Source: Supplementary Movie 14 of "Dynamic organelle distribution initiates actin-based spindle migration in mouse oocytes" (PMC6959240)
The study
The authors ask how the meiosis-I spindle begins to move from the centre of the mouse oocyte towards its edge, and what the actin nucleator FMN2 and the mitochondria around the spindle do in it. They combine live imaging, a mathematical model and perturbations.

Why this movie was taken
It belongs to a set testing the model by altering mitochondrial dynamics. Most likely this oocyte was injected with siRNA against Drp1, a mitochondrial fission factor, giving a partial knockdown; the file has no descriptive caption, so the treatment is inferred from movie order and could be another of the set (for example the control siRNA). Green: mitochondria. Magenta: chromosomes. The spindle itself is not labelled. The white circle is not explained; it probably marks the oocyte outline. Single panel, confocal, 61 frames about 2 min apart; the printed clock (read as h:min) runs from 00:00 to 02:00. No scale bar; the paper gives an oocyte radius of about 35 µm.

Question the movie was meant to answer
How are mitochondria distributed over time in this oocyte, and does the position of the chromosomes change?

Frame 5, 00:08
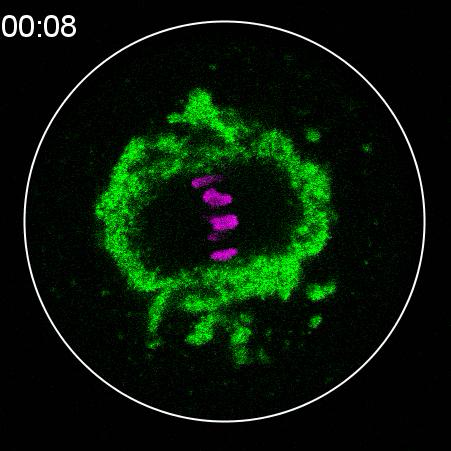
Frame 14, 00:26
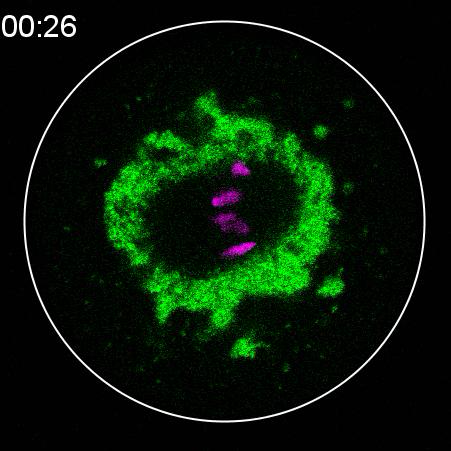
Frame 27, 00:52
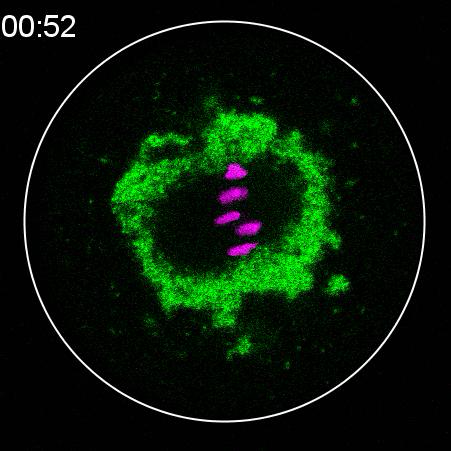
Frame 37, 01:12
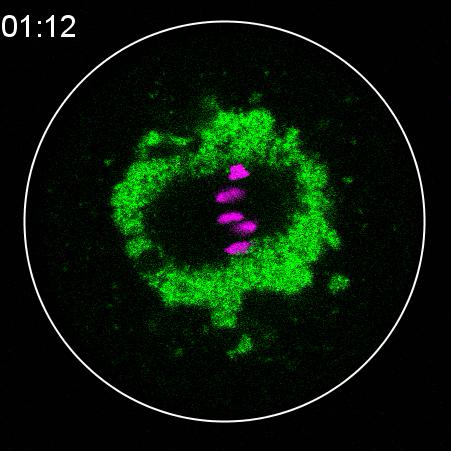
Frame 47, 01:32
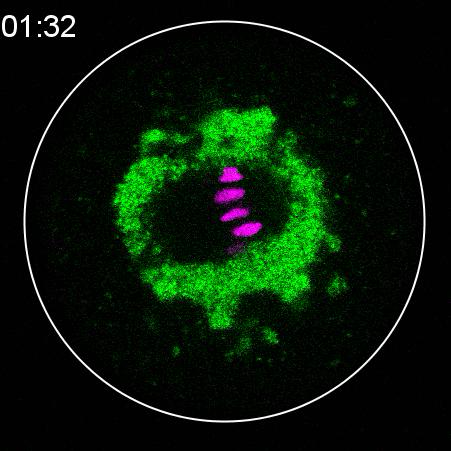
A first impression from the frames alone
Only one half of the mitochondria-free space collapses; simple spindle tilt should shorten both halves. In the frames the plate starts about midway between the two polar mitochondrial walls, roughly 14 µm from each. By the end it is about 6 µm from one wall and still about 14 µm from the other (scale assumes the circle is 35 µm in radius). The asymmetry is present by 00:26 and well developed by 01:32, before the late change in the oocyte outline. Geometrically, tipping a spindle about its plate should shorten both halves by similar amounts, so tilt alone fits poorly. A 6 µm half-space is also short for half of a typical mouse meiosis-I spindle. I infer that mitochondria may have moved over or into the leading half-spindle, that the plate has become off-centre within the spindle, or that the section cuts the two halves unequally. Either of the first two would mean that the mitochondrial void is not a faithful outline of the spindle.

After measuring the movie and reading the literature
Chromosomes end off-centre in their mitochondria-free space
In one mouse egg cell most likely depleted of a mitochondria-splitting protein, the chromosomes start midway across a mitochondria-free space and end close to one edge, and this one-plane movie cannot settle whether that is real or comes from a tipped spindle being cut unevenly.

What cannot be settled comes first. The spindle is unlabelled, the movie shows one section, and this is one oocyte; 0 of 4 other movies repeats the pattern and none is a second Drp1 knockdown. A test of plate length went against the explanation that I rank first.

The observation is real in this section. The oocyte matches the Drp1 siRNA row of Fig. 4j. Its chromosomes start 13.8 and 13.9 µm from the two mitochondrial walls, stand at 15.0 and 9.4 µm by 01:32, and end at 13.6 and 6.0 µm, with three thresholds and an area measure agreeing. Until late, both walls move inward by about 2 µm and the plate moves 2.5 µm towards the right one, so the void narrows while the plate leaves its centre.

The first reader argued that tilt should shorten both halves. That is right only for a cut through the spindle centre, and such a cut is ruled out as the sole cause here. A cut 2-4 µm off-centre through a spindle tilted 15-17°, later 46°, fits the gaps, void width and chromosome-pair length in 8 of 9 epochs. The chromosome pairs shorten from about 5 to 3.5 µm and round up in frames 57-61, which indicates a turn of roughly 45° then. Void width and plate length also shrink together and recover, as a drifting plane would give.

Against this, an off-centre cut should shorten the visible plate. The model predicts 12.6-14.6 µm and the plate measures 14.7-16.9 µm. At the end, when the gaps are most unequal, the plate is as long as ever. Before frame 54 the pairs do not shorten detectably, though noise would hide 25-30°. A plate wider than assumed would ease the conflict; that is untested.

I therefore put unequal sectioning at about 45%, and a plate truly off-centre in a mitochondrial shell that closes on its leading side at about 35%. The first reader's caution that the void may not outline the spindle stands as a possibility, not as a result. In Movie 9 (1 oocyte), ER and mitochondria outline similar halves.

The paper calls mitochondria in these oocytes tight and even and measures front/back intensity only in six migrating oocytes. Supplementary Fig. 6 validates the knockdown without spindle geometry. The review file mentions tilt for another oocyte. The nearest opened paper is the source itself; what remains unreported is the unequal plate-to-wall distance in this section. No search found it elsewhere.

Seen: distances, chromosome-pair shortening, plate length. Untested: cause, mechanism and any effect of Drp1.

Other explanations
1. The plate truly sits off-centre in the mitochondrial void, with mitochondria over or pressed against the leading half-spindle, plus the late turn (about 35%). For: ratio 1.6 by 01:32 without detectable bivalent shortening; long plate chord; right-side mitochondrial line signal rises 874 to 1227 by frame 51 and 1707 at the end, left 1071 to 887 to 1341. Against: no spindle label, one section, one oocyte; the joint dip of width and chord shows that the plane did move relative to the spindle. Test needed: tubulin and z-stack; not available.
2. Unequal half-spindles (about 10%). For: nothing independent. Against: in Movie 9, where ER outlines the spindle space, halves stay similar (13.6/14.0 and 15.2/13.6 µm; 1 oocyte); tubulin unlabelled here.
3. Chromosome sampling only (about 5%). For: swap at frames 5-9. Against: later progressive change, robust to threshold and area.
4. Tilt about a centred cut: rejected as sole cause; the left gap stays about 14-16 µm.
Remainder (about 5%): other mixtures.

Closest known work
PMC6959240 (source, opened) is nearest: same oocyte displayed, front/back mitochondrial intensity measured in six other oocytes, with mitochondria behind. Left as new: the unequal plate-to-wall distances in this one section, and the late bivalent shortening. PMC6063951 (opened, introduction and abstract passages only): the cortical spindle half has more tubulin and MTOCs in mouse meiosis I; no mitochondrial void in the passages read. PMC9747930 (not opened, abstract): DRP1 loss acts on APC/C and segregation. PMC11095938 (not opened, abstract): FMNL2, spindle migration, ER and mitochondria.

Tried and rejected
Rejected: centred tilt alone, whole-cell drift (cannot change plate-to-wall distance), threshold choice, bleaching, duplicated frames. Inconclusive: oocyte-edge tracking too noisy, one fit failed; wall blur. My first conclusion, that sectioning was the likely full cause, was weakened by the chord test. Ellipsoid size comes from this movie's own void, so a fit shows sufficiency only. Seven literature searches found no report of this geometry; they cover only titles and abstracts in open PMC.

